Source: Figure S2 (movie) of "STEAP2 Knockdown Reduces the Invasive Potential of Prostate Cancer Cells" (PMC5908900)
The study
The authors use siRNA to lower STEAP2, a six-transmembrane protein, in two human prostate cancer cell lines, PC3 and LNCaP, and compare proliferation, migration, invasion and gene expression with wild-type cells and cells given scrambled siRNA.

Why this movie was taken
It belongs to the migration assay. LNCaP cells treated with scrambled (non-targeting) siRNA, the control for the STEAP2 siRNA movie, were seeded in an IBIDI culture insert and left to adhere for 48 h; the insert was then removed, leaving a cell-free gap, and fresh medium was added. Single panel, greyscale transmitted-light images from a JuLi microscope, with no fluorescent marker. The printed clock runs from 2016.09.13 15:25:40 to 2016.09.17 14:25:30, about 95 h in 96 frames, so about one frame per hour. No scale bar is given.

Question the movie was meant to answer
How do control LNCaP cells grow, arrange themselves and move relative to the gap over about four days, and does the gap change?

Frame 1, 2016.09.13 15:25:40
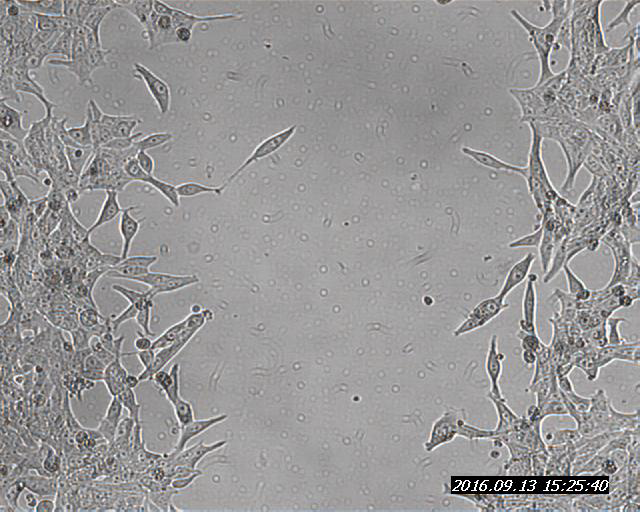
These are LNCaP cells, a human prostate cancer line derived from a lymph node metastasis. In other cultures they are typically spindle-shaped, weakly adherent and slow to divide (roughly one to two and a half days per doubling), and they tend to cluster rather than spread as a tight sheet. STEAP2 belongs to a family of membrane metalloreductases that reduce iron and copper. Scrambled siRNA should leave its expression intact, so this movie sets the baseline against which knockdown is judged. Removing the insert gives the cells free substrate. They could fill it by crawling, which needs actin-driven protrusion, new adhesions and rear release, or by dividing and pushing outward; without a proliferation block, gap closure would mix the two.

At this point two cell populations face a wide gap that is almost free of attached cells. Both are uneven: crowded, overlapping cells alternate with open holes, suggesting patchy cell-cell cohesion. The margins are ragged, with spindle cells extending thin processes into the gap, some in chains and a few nearly or fully detached. This could be early single-cell migration or uneven seeding and insert removal; one frame cannot tell. Flattened bodies with visible nuclei indicate good attachment, while the scattered round, dark cells may be dividing, dying or loosely attached.

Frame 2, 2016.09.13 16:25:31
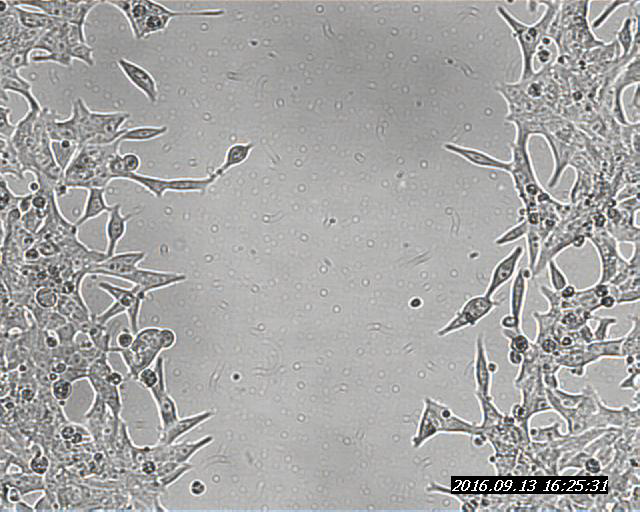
The cells at the gap edge are remodelling their shape and adhesions without a net advance. Both margins moved the same way as the debris lying in the gap, so that displacement is a stage shift, not migration.

The clearest real change is retraction. The outermost spindle cell on one side has pulled in its leading tip and shortened its long rear process, drawing its body back toward the chain it still touches. Further along that margin, a pair of elongated cells has collapsed into a compact, blunt cluster. Front adhesions probably released while actomyosin contracted the cells, perhaps in response to the insert removal and medium change. On the opposite side, most spindle cells hold their shape, but one broad, spread cell has become angular, so protrusion and retraction vary from cell to cell.

Rounded cells stand out more within both populations, and one now lies in the gap. Some may be entering mitosis or detaching, but a focus change contributes and no division is resolved.

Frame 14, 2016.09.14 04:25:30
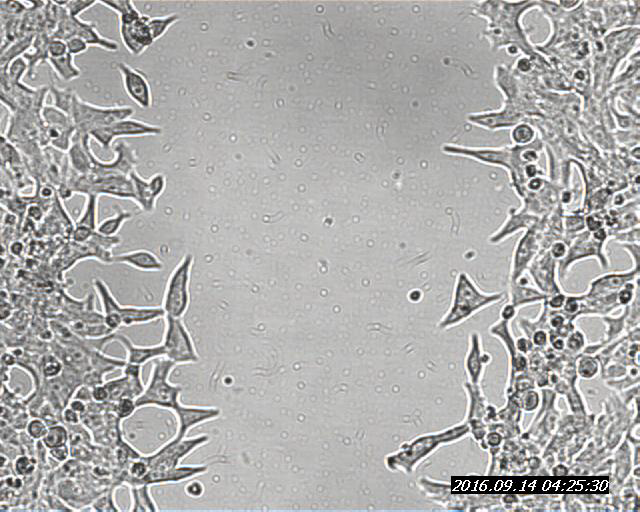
The margin cells are highly motile but gain little ground, because protrusion is repeatedly undone by retraction and the gap stays open. The outermost chain cell, which had shortened earlier, re-extended for about six hours and crawled further out, drawing its link to the chain into a thin thread. It then compacted, and two hours after its furthest reach it was gone from the gap. The compact cell seen at that margin lies where its follower had been, so it is probably the follower rounding up. The leader may have recoiled into it along the thread or detached; two touching round bodies there over the next two hours fit leader plus follower, or a divided follower. The nearby blunt cluster re-extended into spindle cells that now reach furthest from this margin, so the earlier retraction was one phase of a cycle.

Opposite, an outer cell lost contact with its partner, spread into a triangle and then stayed put, perhaps because its competing protrusions pulled against each other. Lower down, a branched cell stretched modestly forward while still attached.

Within this population, a single contracting cell became a touching round pair within an hour, and an hour later both were flattening into angular cells still in contact. This is good evidence for division followed by respreading, although cleavage itself fell between frames.

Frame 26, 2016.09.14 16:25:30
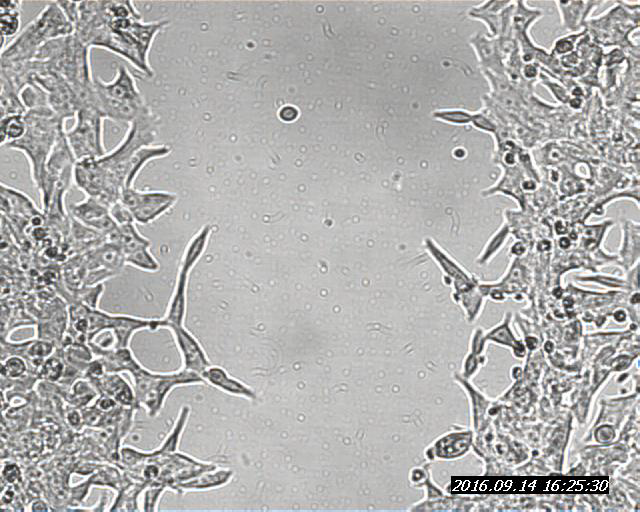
The margin cells now keep a little ground, mainly where they stay linked, but the gap remains wide open. On one side, the spindle cells that had re-extended from the blunt cluster reorganised into a branched network: a spindle cell at its outer end crawled further into the gap while attached behind, and new contacts enclosed a cell-free hole. Above it, two spindle cells that had stood apart were drawn into the margin, which filled some of its notches. Between them, a large sphere showed a dark internal band, and within an hour flat cells occupied its place, which suggests mitosis and respreading, though the chromosomes are unlabelled.

Opposite, the branched cell rounded up at its front as its rear thinned to a tether, then sprang back to the margin within about an hour, so tether recoil does occur here. The stalled triangular cell was re-contacted by a process from the margin, then elongated outward again. Probably cell-cell adhesion both supports advance and limits it.

Detachment occurs too: near the dividing cell, a spindle cell at the margin's edge came free as a compact, pointed body and moved steadily further into the gap without spreading. Its adhesion is probably weak, so it may be drifting or crawling in a compact form.

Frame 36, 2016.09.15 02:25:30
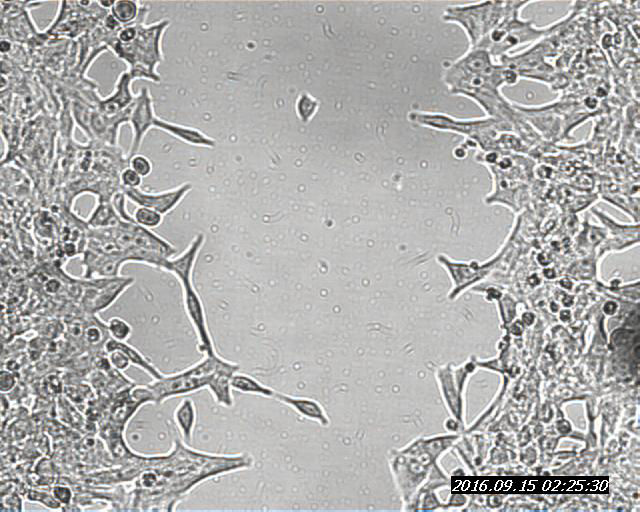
The control cells still advance through strands that form, break and rebuild, but more ground is now being held. The branched network lost one link to its margin, opening the hole it had enclosed, yet its outermost spindle cell crawled further into the gap. It now leads a second cell in tandem, either a follower or a daughter. The network's other arm, previously free, was met by a flat margin cell, so outward strands can become scaffolds that enclose new holes.

Opposite, neighbouring spindle cells joined into a bridge along the margin that held for at least three hours and then broke. Its front part compacted and respread as a triangular cell, while the rest retracted, probably because contractility exceeded adhesion. Below, a compact cell flattened into a broad front, a steadier gain.

The detached compact cell stopped moving within about two hours and stayed round for several more, then spread into an angular shape, so it was viable and has probably attached. Paired round cells newly seen near one margin suggest division, unconfirmed at this sampling.

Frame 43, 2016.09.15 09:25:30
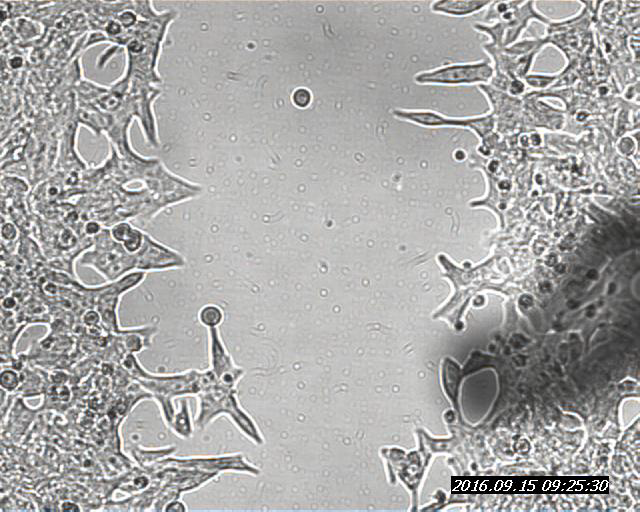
The control cells lose several exposed strands but broaden part of their margin, so the gap stays open. Within an hour, the tandem pair leading the branched network pulled back into compact, rounded bodies at its tip. They stayed compact for about two hours, then respread and sent out a new spindle-shaped front, showing that recoil need not end motility. The strand joining the network to the margin thinned to a thread over several hours, then parted. A round cell now caps the remaining arm, probably the cell at the broken link, recoiled by its own contractility.

Above, shorter spindle cells retracted while their neighbours flattened into a broad, pointed front that filled a notch, a more cohesive gain. Opposite, a second spindle cell emerged beside the first, but the lower broad front narrowed, so that gain was less steady than I suggested. An out-of-focus shadow obscures the middle of this margin.

The isolated cell alternated between round and spread shapes without travelling, so its adhesion is probably weak and reversible.

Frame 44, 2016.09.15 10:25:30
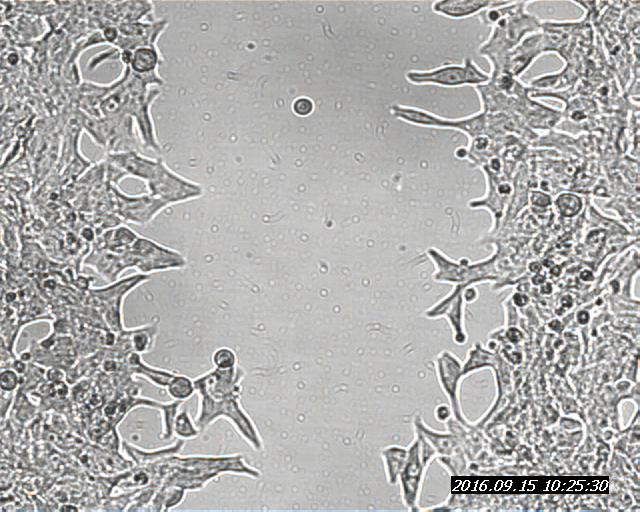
The control cells round up and thin their contacts at several sites in the same hour, so the network loses reach while the wider fronts hold. The round cell capping the network's arm is drawn back toward its base as the arm shortens, so the tether was still pulling after the link broke. A cell in the strand to the margin also becomes a smooth sphere, leaving that connection slender. Contractile recoil would explain both, but mitotic rounding is possible, as for a large round cell newly seen in the same population's upper margin; no division is resolved.

Opposite, the shadow has cleared and the margin beneath is intact. The branched front has narrowed internally into an upper arm and a triangular cell hanging by a thin contact, suggesting cells pulling apart. Below, a compact cluster has respread into elongated cells.

The pointed fronts barely advance, and a hole within one enlarges, so it is stretched rather than tightly sealed.

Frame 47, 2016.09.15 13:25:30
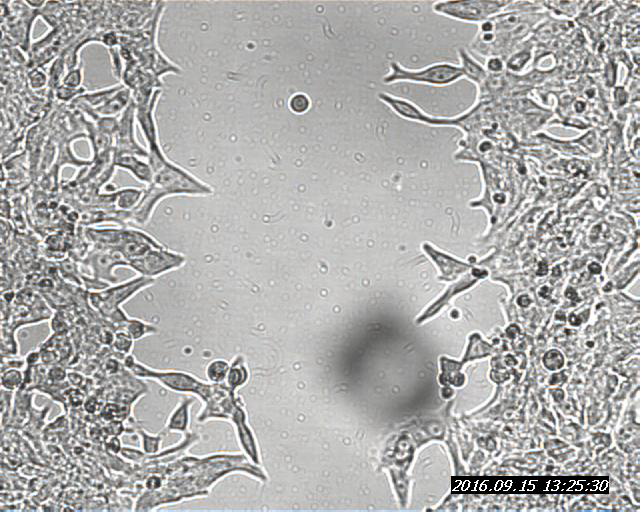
The control cells round up, respread and reconnect within hours, so the network regains continuity without closing the gap. The smooth sphere in the strand to the margin became a spindle again within one hour, rebuilding that link. The large sphere in the upper margin also flattened, and a pointed protrusion later emerged there. Two round cells now sit at the arm's tip, so division is possible there, but sisters cannot be traced. The network's lower limb has meanwhile reached the tip of the front below, enclosing new free substrate.

Opposite, the two upper spindle cells crawled modestly outward while tethered. The triangular cell kept one protrusion and withdrew the other, probably resolving competing polarity. Below, the elongated cell walling a hole collapsed into a compact cluster within an hour, all but opening that hole.

The upper pointed front gained slightly, but holes multiplied behind it, suggesting that advance stretches existing cells more than it adds new ones.

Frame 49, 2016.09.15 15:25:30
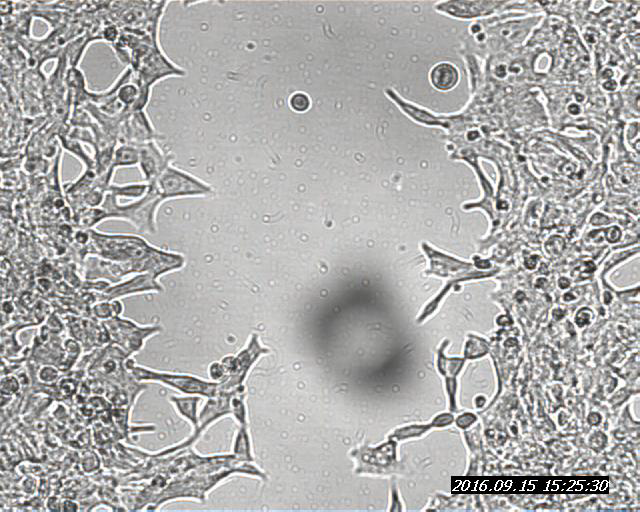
The control cells keep cycling between compact and spread states, and two sites now look more like division than recoil. At the network's tip, one round cell respread into a forked front reaching outward, while the other stayed a large sphere for at least an hour and was then replaced by two smaller, touching round bodies. This is the best candidate yet for a completed division, though hourly sampling misses cleavage. Opposite, the upper spindle cell became a large smooth sphere within one hour, close to where its body had been. A darker band inside suggests mitotic chromosomes, but none are labelled.

Below, the collapsed cluster re-extended within an hour and walled off its hole again. The broad front's leading cell then crawled outward, drawing its followers into a thin, beaded chain, so it gained reach at the expense of cohesion.

The opposite pointed tip holds its position as holes behind it reshape, and the gap remains wide.

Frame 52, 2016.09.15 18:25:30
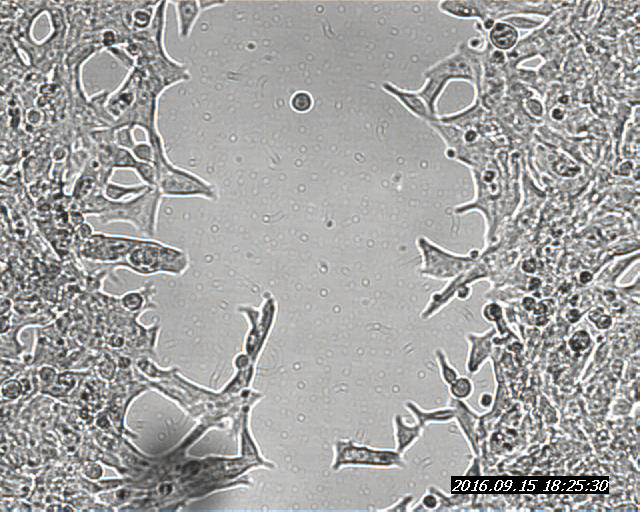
Cell division now contributes to the margin: the large sphere beside the upper spindle cell became a two-lobed body within one hour, and by the next hour flattened cells occupied its place. This sequence, with the earlier dark band, strongly supports mitosis and daughter respreading. The respread cells joined the spindle cell, enclosing a new hole, so division added cells and contacts without sealing the edge. Another large, mottled sphere has appeared above and may be next.

At the network's tip, the two round bodies largely merged into an elongating arm, consistent with daughters respreading, though one round cell remains at its base. The arm extended mostly along the gap, adding little closure.

Opposite, the lower leading cell contracted into a branched shape, then elongated outward while still tethered. Above it, the ring of cells held for two hours, then broke as one cell rounded, probably by contractile recoil. On the network's side, a tapered front became a blunt finger while the strand below withdrew, so the gap stays wide.

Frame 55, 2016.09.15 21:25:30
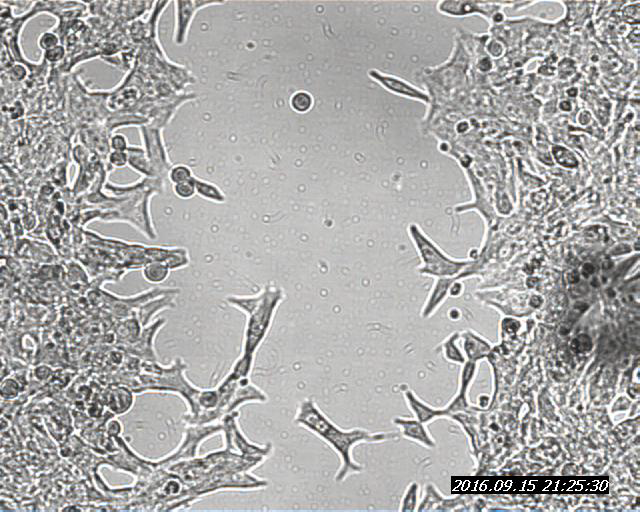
Division now feeds several parts of the margin while tethered cells keep crawling, so the gap gains cells but stays open. The mottled sphere predicted to be next became two-lobed within an hour, then blended into the margin. Just below it, the hole that the earlier daughters had helped enclose filled within two hours as flat cells spread across it, so division followed by spreading can seal small spaces.

On the network's side, a round cell within the margin gave way to a touching pair, probably daughters. On the network's lower limb, a spindle cell was replaced by two round bodies, which respread within the next hour. Another round pair appeared at the base of the upper spindle front, but recoil of two cells is equally possible.

Opposite, the lower leading cell crawled outward while its tether thinned to a faint, nearly broken thread, probably because traction is overcoming cell-cell adhesion. Behind it, the round cell re-extended and the broken ring closed again within an hour, holding since.

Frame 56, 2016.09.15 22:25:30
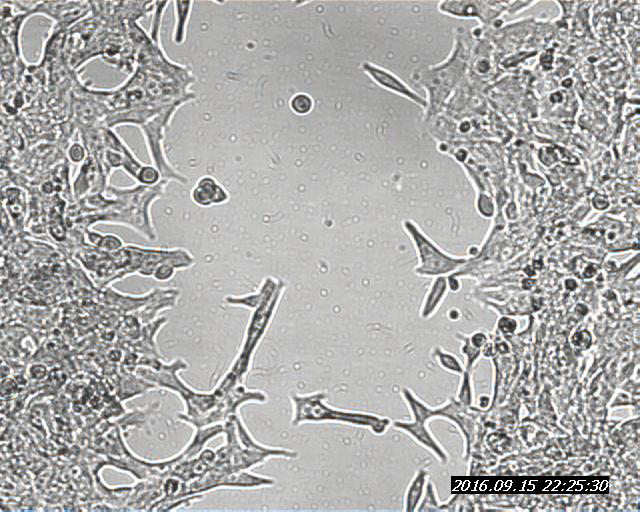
The control cells break contacts at the most exposed sites, so two groups now lie in the gap with little or no link to their margins. On the network's side, the upper spindle front came away: its round pair and spindle cell drew together into a compact cluster of about three, leaving clear substrate behind. Rounding, whether mitotic or contractile, probably weakened their adhesions while cell-cell contacts held them together.

Opposite, the lower leading cell withdrew its side branch, flattened a blunt front and became a long bar with a knobbed rear. Its tether appears parted, though a very thin contact could remain. The follower, instead of recoiling, lengthened and joined its neighbour in a fork, which suggests firm substrate adhesion. Above, the outer ring cells became more compact and round, but the ring stayed closed.

The network's lower limb pushed a pointed process outward, and its main arm narrowed. Neither closes the gap, so reach is again gained at the expense of cohesion.

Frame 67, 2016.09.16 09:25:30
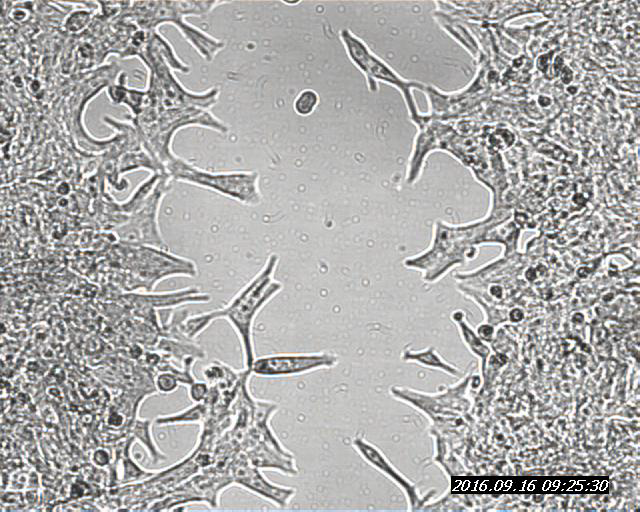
The control cells now exchange cells across the gap while its margins draw closer, the free substrate shrinking by about a seventh over these eleven hours. The bar-shaped cell that left the opposite margin moved across to the network within about four hours, confirming its tether had parted. A large sphere then appeared at that contact and flattened within about an hour; a spindle cell now points from there back into the gap. It could be the migrant, a daughter or a network cell.

The detached cluster survived. It contacted a margin process, then respread into a spindle and later a blunt front, so lost contacts are reversible.

Opposite, the upper triangular cell became a sphere with a dark internal band, broke up its outline into a cluster of blebs by the next hour and respread as part of a broad front an hour after that. The band and quick respreading favour mitosis, with blebbing as daughters separate, over death. Below it, the ring opened and one cell rounded, lost its tether and re-elongated alone, while the fork withdrew into a wider front.

The isolated sphere became two-lobed within an hour and has stayed a compact pair of lobes, suggesting division with daughters that did not spread, though simple elongation remains possible.

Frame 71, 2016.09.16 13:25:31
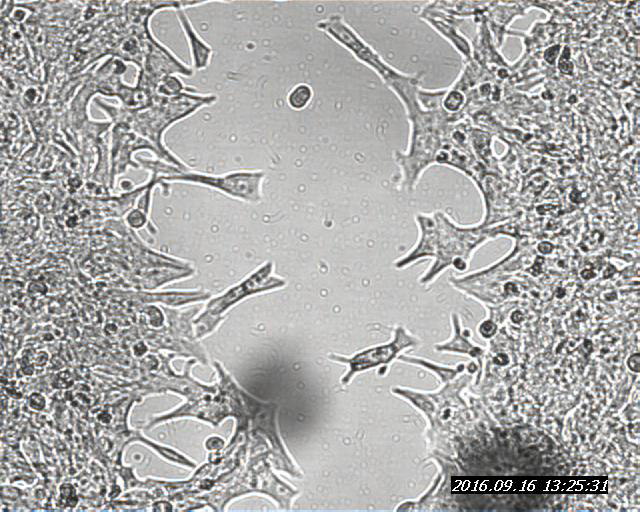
The control cells exchange another cell across the gap, showing that loss of contact can free a cell to travel. The spindle cell pointing out from the network broke from its base and swung toward the opposite margin within an hour, trailing a thin tether to the branched cell. By the next hour the tether was gone and the cell was compact and angular, probably because its rear had released and recoiled. It then spread, met a process reaching from the opposite margin and elongated with several competing protrusions. The branched cell, also freed from the base, straightened into a spindle against its margin.

In the network's lower limb, a rounded body gave way to a touching pair that flattened within an hour, probably another division. Opposite, the lowest spindle cell withdrew, while the upper one extended modestly as the small hole at its base filled.

The isolated body stays oval and at times clearly two-lobed as it turns. Daughters still pressed together would look like this, so division remains open although none have separated. The gap remains open.

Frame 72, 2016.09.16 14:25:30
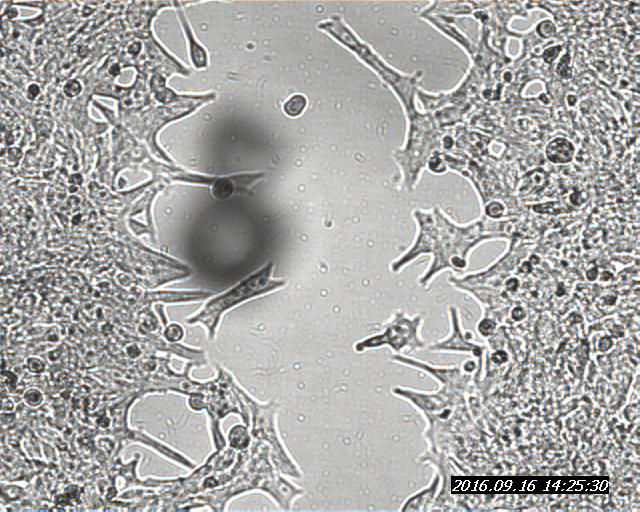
The freed migrant is resolving its competing protrusions and pulling itself toward the opposite margin. Within this hour it lost most of its arms and its contact with the process that had met it. Its body contracted and moved closer to a neighbouring margin cell, with a broad, ruffled edge facing that cell and one thick tail left in the gap. Probably one front has won while actomyosin draws in the rest, completing the crossing.

On the network's side, the branched cell kept its forked front but replaced its blunt base with two short feet. The margin beside it withdrew, opening a notch with a round cell on its edge. In the lower limb, a cell arm dividing two holes retracted and they merged, so the network again loses cohesion. A dark sphere now overlies the upper spindle cell, probably a loose cell that settled there, although local rounding is possible.

Within the opposite population, a large mottled sphere may be entering mitosis. The isolated cell turned and drifted without spreading, supporting weak adhesion.

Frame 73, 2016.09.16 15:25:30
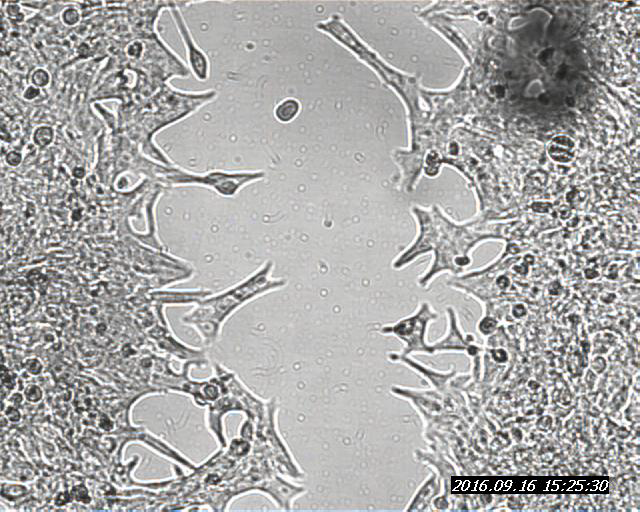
The migrant completes its crossing: it shortened its thick tail to a small knob, drew its body toward the opposite margin and spread against the neighbouring cell, so the two now touch. This fits the idea that one front won while actomyosin pulled in the rear.

On the network's side, the branched cell kept its fork but flattened its two feet into a broad base, probably regaining adhesion and contact with its margin. The round cell on the notch gave way to an elongated edge. On the upper spindle cell, the dark sphere became a bulging body within the strand, so local rounding and respreading now looks more likely than a loose cell lying on top. In the lower limb, the retracted arm reconnected, dividing the hole again.

Opposite, the large mottled sphere now shows parallel dark bands, probably separating chromosome sets, which strengthens the mitosis reading. The isolated cell only drifted, and the gap stays open.

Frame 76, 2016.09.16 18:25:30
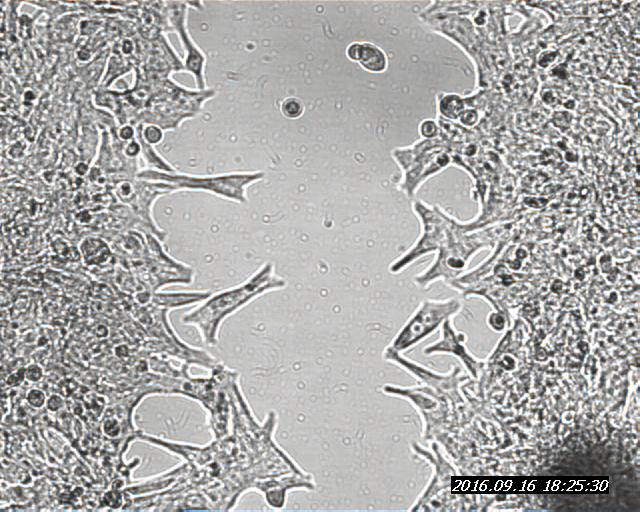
Division, detachment and respreading are all under way at once, so the population gains cells while the gap stays open. Opposite the network, the banded sphere widened within an hour and became two touching round cells by the next. Both then blended into the layer, confirming mitosis; its hourly pace suggests slow separation, or stages missed by the sampling.

At that population's upper margin, the long outer spindle cell rounded up along its length, stayed tethered, then broke free as a compact, two-lobed body. The cells at its base rounded too, probably weakening the shared contact; mitosis there is possible but unresolved. The migrant respread within an hour into a long cell linked to its neighbours, so it has joined the margin.

On the network's side, the upper spindle's bulge flattened into a forked front, supporting local rounding. Above it, two fronts met and broadened, and in the lower limb a small hole closed as cells spread. The branched cell's broad base drew back into feet, so that gain was temporary. The isolated body changed from an oval to a smaller circle, which fits two joined cells turning end-on as well as one cell contracting.

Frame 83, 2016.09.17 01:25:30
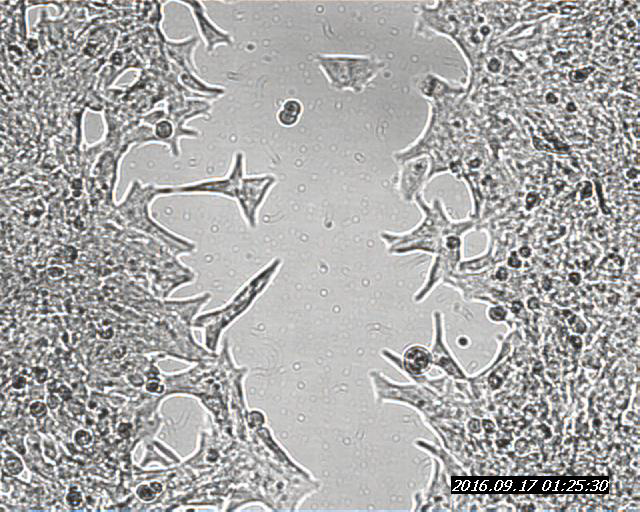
The control cells repeatedly give up adhesion and regain it, so the gap narrows only slightly while its occupants change. Opposite the network, the cell that broke free stayed compact for at least an hour, then flattened and elongated over two more. It became a broad, straight-edged cell that has barely moved, so it has new adhesions but no persistent front. The round cells it left at that margin flattened into a smooth front within about two hours, suggesting contractile recoil, though daughter respreading is possible.

Lower on this margin, the broad cell that is probably the migrant became a large sphere within one hour and has stayed round for at least three more. Its dark internal clumps suggest mitosis, but no cleavage is visible.

On the network's side, the upper spindle grew a multi-armed front as its rear thinned, probably from competing traction. The branched cell lost its fork and became a narrow spindle.

The isolated cell is now a clear touching pair, reviving division as an explanation; the pair probably existed before and has rotated into view.

